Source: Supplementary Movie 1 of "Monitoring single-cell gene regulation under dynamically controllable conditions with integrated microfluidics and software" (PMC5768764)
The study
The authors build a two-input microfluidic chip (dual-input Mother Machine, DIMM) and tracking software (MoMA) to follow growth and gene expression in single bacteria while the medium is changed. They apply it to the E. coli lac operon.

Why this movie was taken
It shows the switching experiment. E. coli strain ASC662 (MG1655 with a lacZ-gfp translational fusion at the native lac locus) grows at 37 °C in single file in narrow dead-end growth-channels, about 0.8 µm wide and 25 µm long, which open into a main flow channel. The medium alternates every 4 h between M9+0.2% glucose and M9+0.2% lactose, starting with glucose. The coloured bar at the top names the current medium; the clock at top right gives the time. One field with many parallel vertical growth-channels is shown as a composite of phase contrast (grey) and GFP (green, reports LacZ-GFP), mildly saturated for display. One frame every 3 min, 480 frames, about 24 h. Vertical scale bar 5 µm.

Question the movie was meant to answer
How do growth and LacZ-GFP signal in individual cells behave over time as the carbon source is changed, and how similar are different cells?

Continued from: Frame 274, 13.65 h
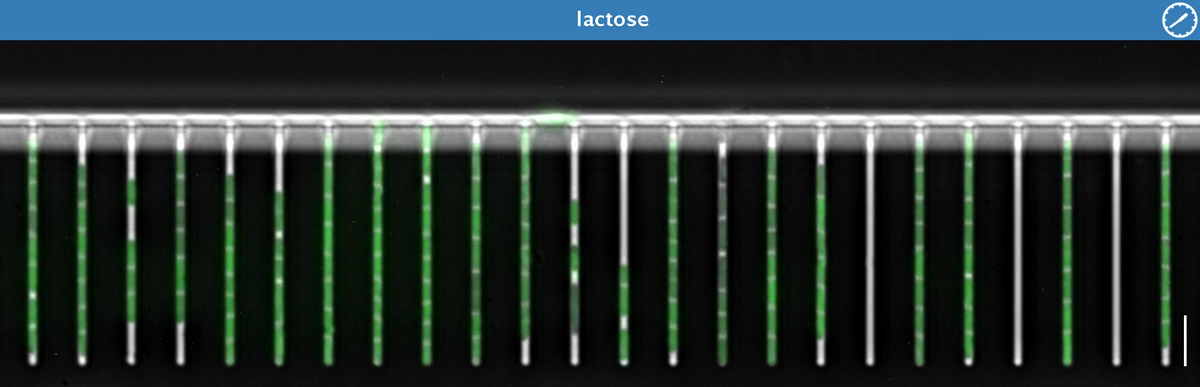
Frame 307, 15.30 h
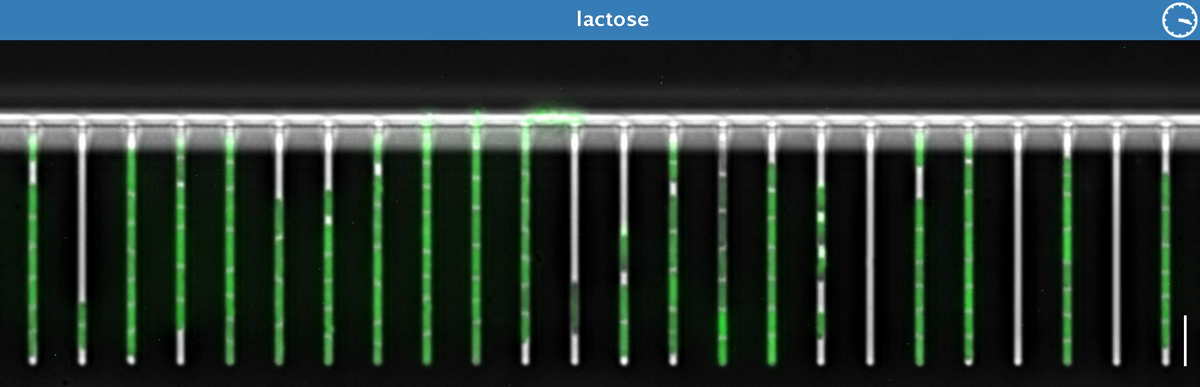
The surviving lineages keep growing on lactose with the operon strongly induced, and no general arrest appears 3.3 h after the switch. In the third channel, separated cells close their gap and extend both toward the closed end and out to the mouth, doubling their combined length in about 1.6 h.

The remaining differences are of two kinds. The twelfth lineage's dim inner segment keeps its length and position for the whole 1.65 h, even after its brighter relatives leave by 14.50 h. This favours impairment over late induction. In the fifteenth, the innermost cells become clearly LacZ-GFP-positive by 14.75 h, among the brightest in view and slowly lengthening, while outer relatives stay faint. LacY feedback probably amplified a difference in induction timing, although altered growth or protein turnover could also contribute.

The second lineage separates and loses most cells between 14.75 and 15.00 h despite robust expression, so washout is again likely; its faster-growing survivors could refill the channel.

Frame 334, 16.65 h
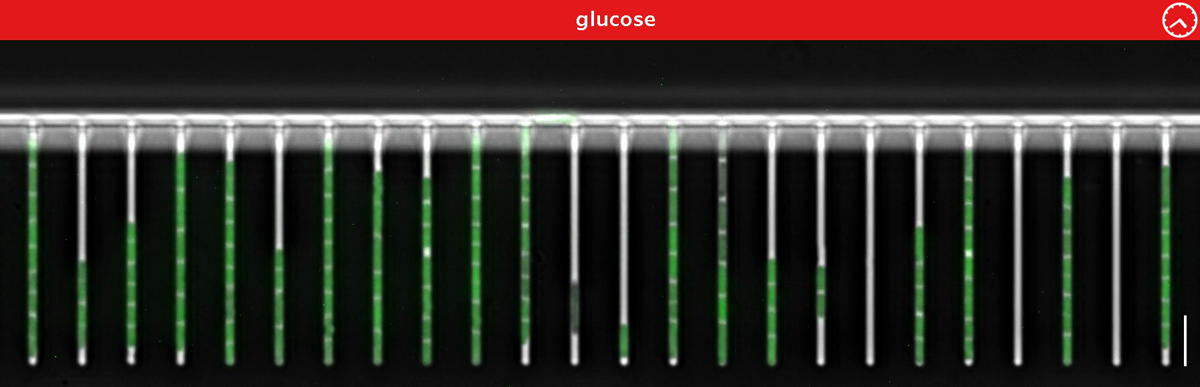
The lineages pass from lactose back to glucose at 16.00 h without a visible pause, as at 8.00 h. The inner part of the ninth file lengthens steadily through the switch until it meets a detached outer relative by 16.40 h. The eighth, after losing its outer cells, then lengthens by nearly 30% in 0.65 h, a doubling time near 1.8 h. The second lineage's survivors nearly double between 15.30 and 16.65 h, refilling their channel as expected.

LacZ-GFP remains strong, though typically about a fifth lower at 39 min. That is close to what growth alone would dilute, so synthesis has probably stopped quickly. The fifteenth lineage's innermost cells no longer stand out so strongly, while their faint outer relatives remain. Growth has probably shared the inner cells' excess protein among progeny, although slowing synthesis may contribute.

The twelfth lineage's dim segment stays unchanged in length and position on glucose too, further supporting impairment over failed lactose use. The thirteenth breaks up and loses most cells by 16.20 h, starting around the switch; washout is likelier than glucose intolerance.

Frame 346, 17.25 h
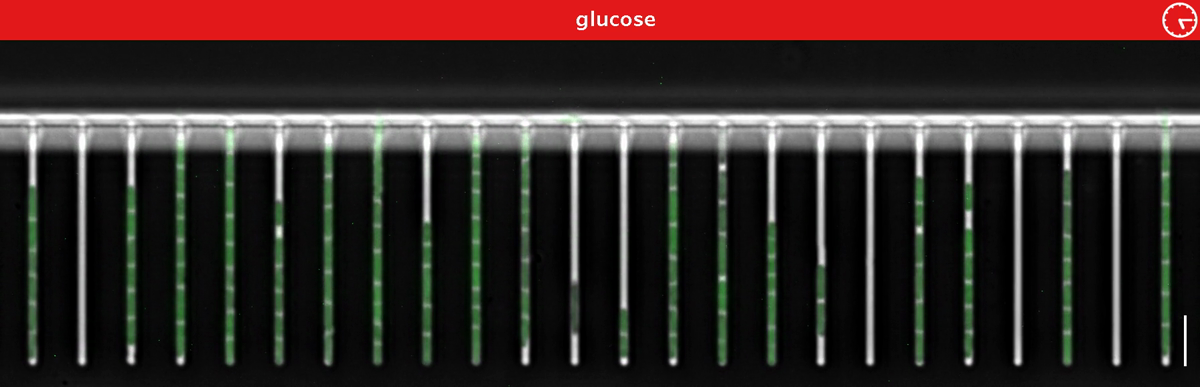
The lineages are now visibly diluting their LacZ-GFP as they grow on glucose, 1.25 h after the switch, much as they did at a similar time on the first return. The signal fades broadly and gradually as junctions move apart. The sixteenth file lengthens steadily by about 35% in 0.6 h without losing cells, and the sixth by about 30%, giving doubling times near 1.4–1.5 h. At that pace growth alone would remove over 40% of the protein present at the switch, so repression of new synthesis remains a sufficient explanation.

The few cells left in the thirteenth lineage lengthen by roughly 40%, which supports washout over glucose intolerance for their lost relatives. The second lineage, refilling well until then, vanishes down to the closed end between 16.75 and 16.85 h. This is too abrupt for growth-driven expulsion, so flow or pressure probably dislodged the file. The twelfth lineage's dim segment still neither lengthens nor moves, as expected if it is impaired.

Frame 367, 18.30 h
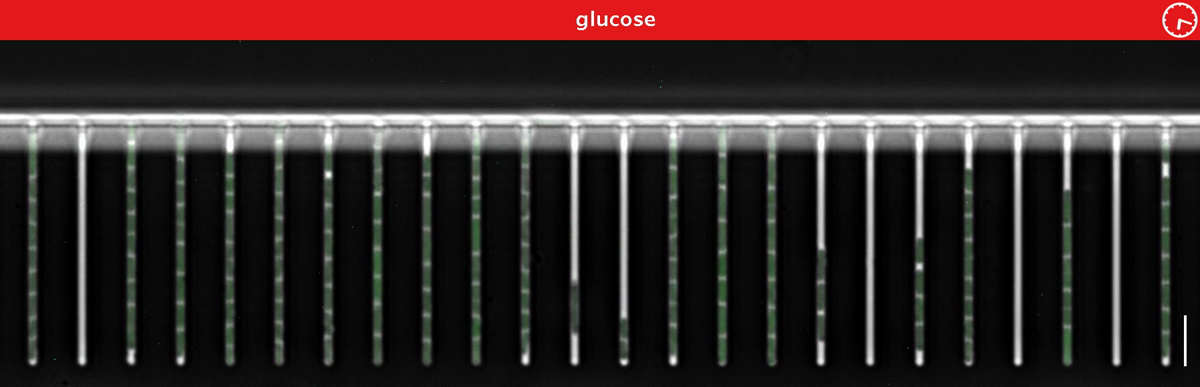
Growth keeps diluting LacZ-GFP, which is now weak in most lineages 2.3 h after the return to glucose. The ninth and sixteenth files lengthen without visible loss, the ninth by about 40% between 17.25 and 17.95 h. That is a doubling time near 1.3–1.4 h, so roughly 30% of the protein present at the switch should remain if synthesis is repressed. The signal has fallen to between a fifth and a quarter, slightly more than dilution predicts, as expected if some GFP bleaches. Fading is again gradual within each file.

Differences between lineages persist. The fifteenth sheds its faint outermost cell by 17.40 h and is now among the more LacZ-GFP-positive files. It retains descendants of the strongly induced inner cells, and it elongates only about half as fast as its neighbours, so its protein is diluted less. Lineage loss and slow growth together can thus reverse a file's rank.

The thirteenth and seventeenth lineages separate by 17.60 h. Their outer cells leave by 17.80 and 18.10 h, and the remaining cells slowly lengthen. The nineteenth abruptly loses about half its file by 17.95 h, probably by washout. The twelfth lineage's segment remains unchanged, extending its arrest.

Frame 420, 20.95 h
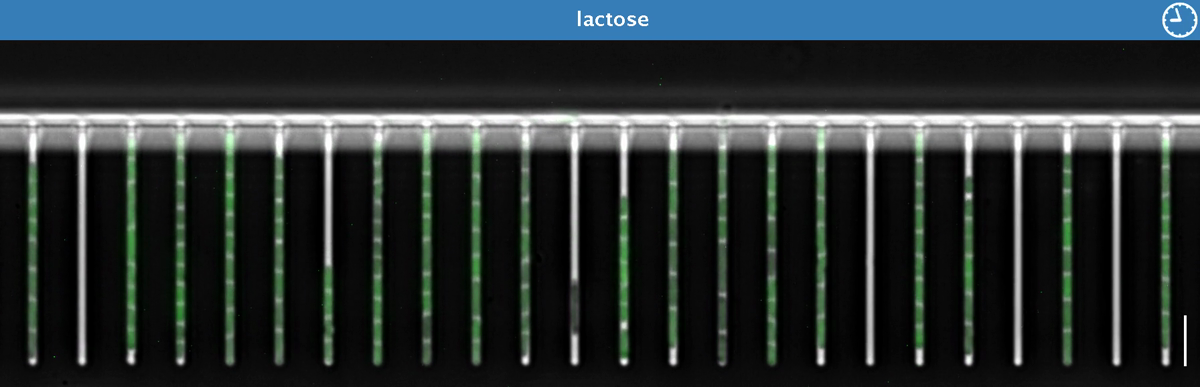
Lactose returns at 20.00 h and the lineages again induce the lac operon quickly, reproducing the memory effect of the second switch. Growth had first diluted LacZ-GFP to a barely visible residue: the seventeenth file roughly doubled in the last 1.3 h of glucose. Yet LacZ-GFP is faintly visible in many files 30 min after the switch and clear in nearly all by 57 min. Elongation drops to about half or less for some 15 min and recovers by 20.3 h; the thirteenth file still lengthens by nearly half over 0.9 h. A little inherited LacY and LacZ probably suffices.

Induction is still uneven. The sixth file brightens later than the third to fifth, and dim cells persist in the eighth and sixteenth. The fifteenth is split: its outer cells brighten with the other lineages, while its inner cells stay faint despite carrying more signal than most at 18.30 h. The two innermost had already almost stopped lengthening on glucose by about 19 h, so general slow growth or damage, rather than too little inherited protein, probably limits them.

The seventh lineage loses outer cells by 20.50 h, probably by washout, while its survivors induce. The twelfth's dark segment remains unchanged.

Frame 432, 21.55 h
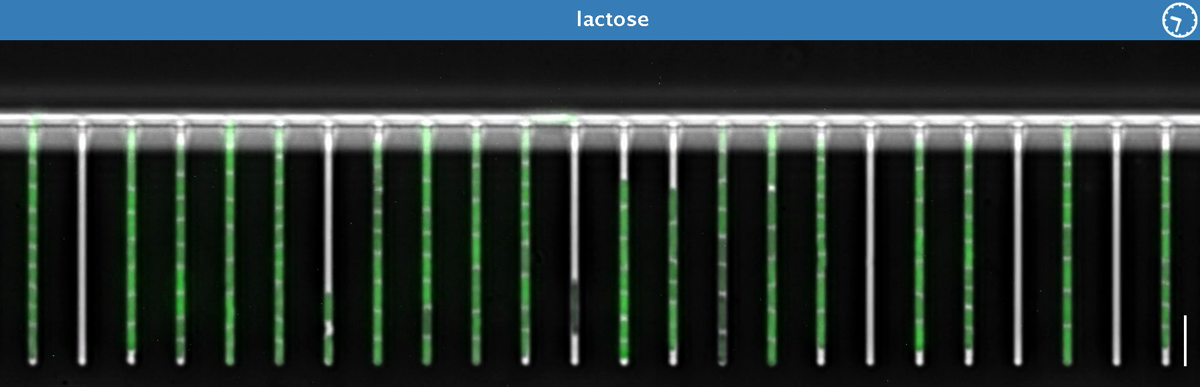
Most lineages are now in established lactose growth and still accumulating LacZ-GFP, 1.55 h after the switch. Most late cells have caught up: the dim parts of the sixth, eleventh and sixteenth files brighten within this 0.6 h, and the ninth's innermost cell gains signal while lengthening slightly, although the cell next to it remains dimmer. LacY feedback plus GFP maturation probably explains this filling-in. At the same point in the first lactose phase, some lineages were still dark and stalled.

The thirteenth file, after slipping back slightly by 21.15 h, extends by about 18% in the next 0.4 h, giving a rough doubling time near 1.7 h.

The fifteenth lineage remains the outlier, but only in part: its outer cells are now clearly LacZ-GFP-positive, while its inner cells stay very faint and hardly lengthen. The eighth's outer cells also lag their brighter inner relatives while drifting outward, so neighbours sharing one medium still respond unequally.

The seventh lineage fragments by 21.15 h and loses cells by 21.45 h despite robust expression. Washout is likely, though lysis cannot be excluded. The twelfth's dark segment stays unchanged.

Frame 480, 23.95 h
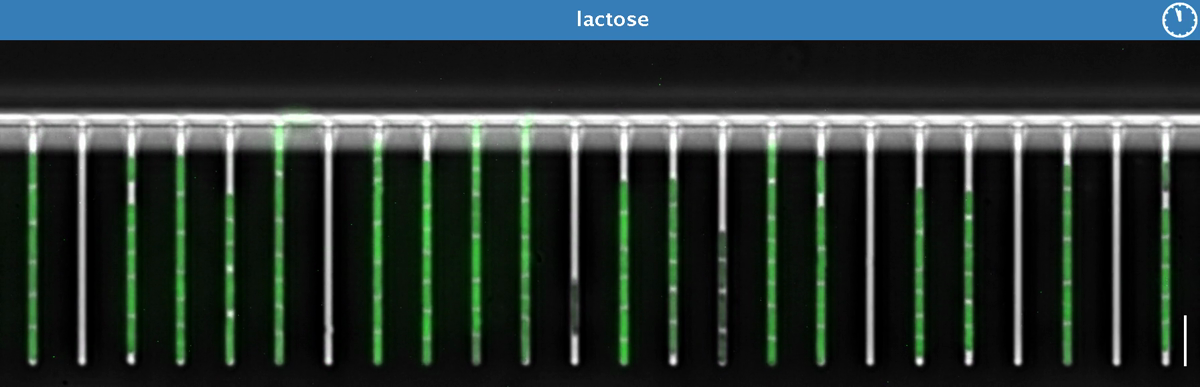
Most lineages now grow steadily on lactose with LacZ-GFP strong along their length, nearly 4 h after the switch. The ninth file's dim inner cell is no longer distinct by 23.15 h. The eighth's dim outer cells gain signal by 22.75 h before leaving, which supports delayed rather than failed induction. The nineteenth's remaining file lengthens by roughly two-thirds from 22.75 to 23.95 h, a doubling time near 1.6 h.

The fifteenth lineage shows why average signal misleads. Its bright, growing outer cells leave by 22.75 h, and the faint cells left behind keep the same length for 1.2 h, while the neighbouring fourteenth file lengthens by about 40%. Its two innermost cells had already nearly stopped on glucose, so lactose starvation cannot be their original problem. Damage or dormancy that limits both growth and expression fits better, but the movie does not show the cause.

The seventh lineage is gone by 23.15 h, by washout or lysis. The twelfth's dark segment never resumes growth. Three lactose phases thus show slow, scattered first induction, then faster, more uniform responses, probably through inherited Lac proteins.

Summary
Each channel holds a small *E. coli* lineage that grows, divides and sheds cells into the flow. On glucose the lac operon is visibly silent. The 4 h switch to lactose stops growth in every lineage within minutes, because cells need LacY and LacZ to feed on lactose and make its inducer. LacZ-GFP first appears from about 4.6 h, then spreads cell by cell as growth resumes. The fifth and twentieth lineages show their first positive cells only at about 6.3 h, the slowest cells wait over 3 h, and a few never visibly respond.

Return to glucose at 8 h causes at most a brief slowing. Synthesis is probably repressed and growth dilutes the stable protein to a faint residue by 11.50 h. At 12 and 20 h lactose induces most lineages within about 30–60 min, and growth only drops to about half or less for some 15 min, probably thanks to inherited Lac proteins. Glucose from 16 h repeats the dilution. Typical doubling times after adaptation are about 1.4 h on glucose and 1.6–1.7 h on lactose. Flow also empties several channels, so the lineages compared change over time.

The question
The movie answers this clearly in quality but only partly in numbers. Cells differ most at first lactose exposure: the first visible cells of different lineages are spread over about 1.8 h (4.55–6.35 h), and growth largely follows induction. At the second and third exposures that spread is about 0.3–0.4 h. Repression is more uniform. The signal falls about as fast as growth would dilute it for the first hour, then somewhat faster; photobleaching, about 20% per cell cycle in this setup (PMC7738171), and the display cut-off probably account for the difference. Exact lag distributions and expression levels need tracking of raw data, because the display is saturated, GFP maturation delays detection and cells are washed out. Inherited Lac proteins explain the faster responses well and were tested elsewhere (PMC4177670, PMC7738171), but not by this movie.

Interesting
1. The twelfth lineage's innermost cell slows after 8 h, has almost stopped by 11.50 h and stays in place to 23.95 h. It fades gradually, without sudden loss or visible lysis, and never clearly responds to lactose although it starts with plenty of LacZ-GFP. I am confident of the arrest, not of its cause; damage or dormancy are possible. Propidium iodide and a growth reporter would help, and its slow fading gives a rough internal estimate of bleaching.

2. The fifteenth lineage repeatedly splits into growing, responsive cells and faint, slow ones. Its inner cells become very bright in the second lactose phase, yet by about 19 h the two innermost have nearly stopped growing on glucose, and they stay faint in the third while outer relatives induce. Arrest before lactose returns argues against lactose starvation as the first cause. Damage or ageing at the closed end is possible, with low confidence; a constitutive reporter, recovery and sequencing could test it.

3. The sixth lineage's dark cells fail to elongate visibly even after more than an hour of glucose, until they leave by 9.75 h. First-switch starvation may leave some cells dormant or damaged, or the defect may predate it. I am fairly sure of the arrest, not its cause. Tracking their earlier growth, viability dyes and pre-induction with IPTG would help.

